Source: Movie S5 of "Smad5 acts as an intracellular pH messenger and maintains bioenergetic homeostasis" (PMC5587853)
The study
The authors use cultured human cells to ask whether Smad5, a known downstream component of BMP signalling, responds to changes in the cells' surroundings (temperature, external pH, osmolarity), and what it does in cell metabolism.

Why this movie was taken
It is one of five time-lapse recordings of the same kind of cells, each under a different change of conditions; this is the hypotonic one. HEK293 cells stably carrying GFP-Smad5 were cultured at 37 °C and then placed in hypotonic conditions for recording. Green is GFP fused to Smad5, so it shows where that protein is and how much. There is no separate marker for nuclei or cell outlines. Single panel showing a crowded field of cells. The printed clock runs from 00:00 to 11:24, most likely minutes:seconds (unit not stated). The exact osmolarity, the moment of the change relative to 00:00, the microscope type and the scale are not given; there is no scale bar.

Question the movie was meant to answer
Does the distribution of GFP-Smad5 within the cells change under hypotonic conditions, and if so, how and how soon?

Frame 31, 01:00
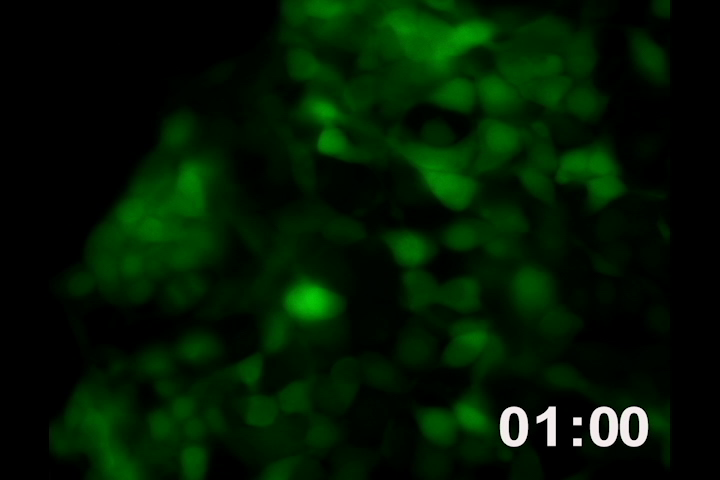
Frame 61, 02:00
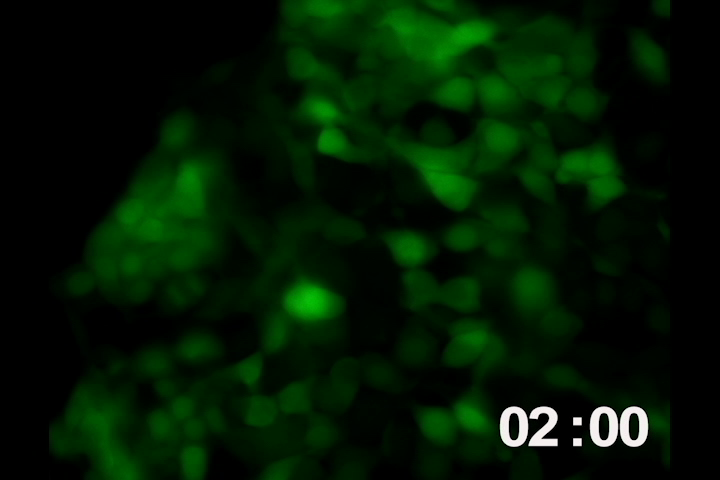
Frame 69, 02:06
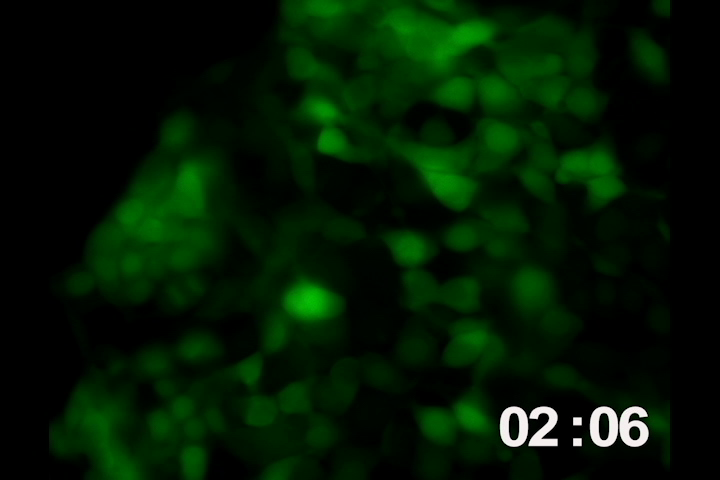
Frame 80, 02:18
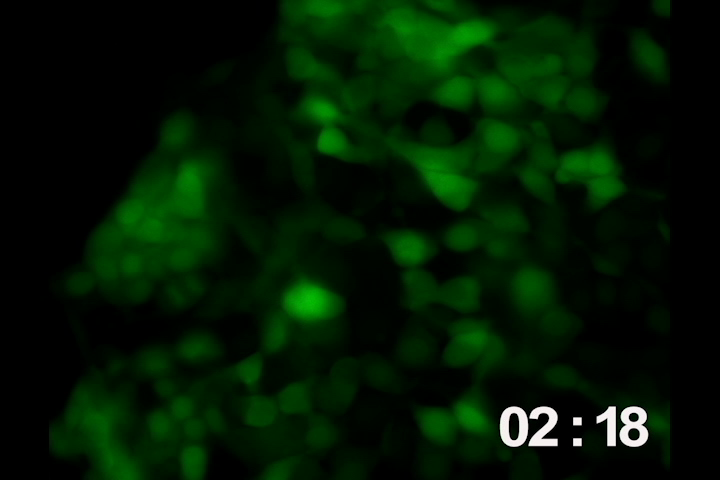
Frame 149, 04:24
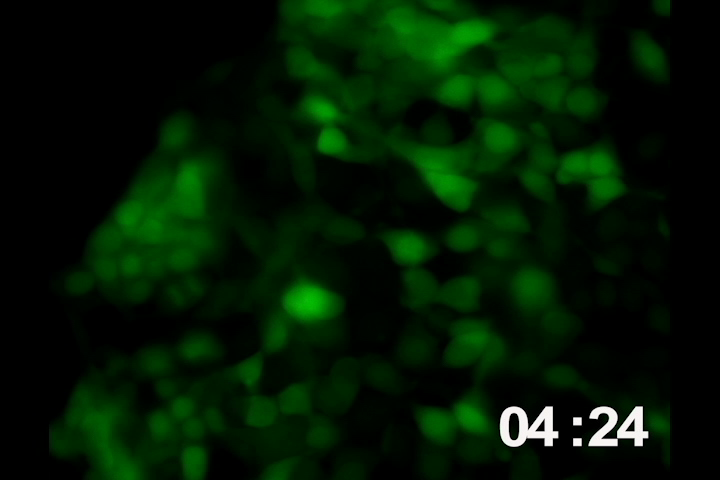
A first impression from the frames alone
GFP-Smad5 gathers in nucleus-sized bodies under hypotonic conditions without BMP being named as a treatment. Seen: smoothly filled cells resolve into discrete round bodies in fading cytoplasm. In one upper-cluster cell the centre goes from about 1.6 to 2.4 times its cytoplasm (earlier notes), and no dark nuclear hole appears. Established: Smad5 shuttles, and BMP signalling retains it in the nucleus. Inference: slower export, faster import or better retention driven by ion, pH or volume change. Unequal dilution of nucleus and cytoplasm could contribute. It would mean an osmotic change can move a BMP effector in the same direction as BMP does. There is no isotonic control in this movie, so light exposure or time in the chamber could also contribute.

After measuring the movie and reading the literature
Diluted medium pushes Smad5 into nuclei
In diluted (hypotonic) medium, 79 of 89 nucleus-sized bodies in one field of human kidney cells became brighter relative to their surroundings for the GFP-tagged signalling protein Smad5, which is the result this movie was published to show.

What this movie lacks comes first: no DNA marker, no isotonic or free-GFP recording, and one field. It can show a redistribution, not its cause.

The redistribution is there. The file holds 60 distinct images, nearly motionless and unsaturated. With bodies picked on the average of first and last image, 79 of 89 become brighter relative to their rings, by a median 1.13-fold (1.12-1.18), and 75 of 89 gain in a difference that no constant offset can change. At three quarters of the movie, before most of the dimming, 78 of 89 centres are brighter in absolute level, by a median 15%, against 7% for their rings. Seven hand-placed cells in the wedge, polygonal and upper clusters agree.

The same measure gives 1.14 in acid, 80 of 101, where accumulation is expected and plain by eye. In the export movies it gives 0.98 in cold, 1.03 in hypertonic and 1.05 in basic medium. Those are not reversals; reversal appears only for bodies picked in the first image, a choice biased downward, just as picking in the last is biased upward. A small generic sharpening may therefore be part of the hypotonic number.

Other measurements go against a strong reading. The field falls to 0.855 of its starting total, so late ratios are inflated. The lone bright body gains nothing; only its surround fades. First-picked bodies gain in centre-minus-ring in just 47 of 83. Outlines sharpen, although gain, offset and sharpening together do not remove the extra signal in the seven cells. The clock behaves as playback timecode, so there is no rate per minute (inference).

The interpretation, nuclear accumulation without BMP, is supported mainly by the paper. Its abstract and Results state it and cite this movie. Figure 1E,F plots a rise from about 1.5 to 2.2 at 250 mOsm/kg and shows it for endogenous protein; Figure S3E shows stills; Smad4-null cells respond; charge-cluster mutants do not, which also argues against simple swelling.

Untested in hypotonic medium: export block and BMP-receptor inhibition, both tested at 37 and 25 degrees. The pH link rests on single-intensity BCECF, which dilution could mimic (inference). Later work uses the ratio as a pH reporter; NFAT5 moves the opposite way.

Verdict: confirmed in this field except for the lone body, read correctly, and already published as the purpose of the movie.

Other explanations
(1) Fade, black level or bleaching alone, about 4%: explains the lone body and part of the late ratio rise; against it, 78/89 centres are brighter in absolute level at 3/4 of the movie and 75/89 gain in centre minus ring at the end.
(2) Focus improvement or rounding as main cause, about 8%, likely partial: outlines sharpen; the small symmetric rise in S2 (1.05) and S3 (1.03) hints at a generic component; residuals survive a sharpening fit.
(3) Passive swelling or thinning of cytoplasm more than nucleus, about 8% as main cause: wide-field signal follows thickness and this movie cannot exclude it; mutants that should swell equally do not change ratio, and fractionation agrees.
(4) Light or chamber time, about 3%: not reproduced at this size in S1-S3; no matched isotonic movie exists, so not fully excluded.
(5) Hidden BMP signalling, about 2%: in hypotonic medium only Smad4 loss was tested; 3A/3D, BMP4 and LDN tests were at 37 and 25 degrees. The percentages are judgement and overlap as contributors.

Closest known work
PMC5587853 (source; opened): same movie, same claim, quantified with n = 30 cells. Nothing is left as new except a time course and body counts for this movie.
PMC12494554 (opened at passages): eGFP-Smad5 nuclear/cytoplasmic ratio as a pH reporter, unaffected by SB431542 and LDN193189; the passages read change pH, not osmolarity.
PMC11585160 (review, opened at passages): restates movement with temperature, pH and osmotic pressure.
PMC9377714 (opened at passages): NFAT5 goes the opposite way, leaving the nucleus in hypotonic medium through exportin-T.

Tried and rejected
Strict blob detection: only 3-6 bodies and a crash on S3; replaced. Picking bodies in the last image: biased up, rises in all five movies. Picking in the first image: I first called this the fair choice; it is biased down (S4 acid comes out flat), so the symmetric pick of a check is now the headline. With it the export movies are near 1, not clearly reversed, so I dropped the claim of measured reversal except for first-picked bodies. Dropped also: "surrounds stay level" (rings rise 7% by 3/4, then fall). Lone body rejected as an example of gain. Per-minute kinetics rejected because the clock looks like playback timecode. Searches for an independent hypotonic Smad report found only the source.

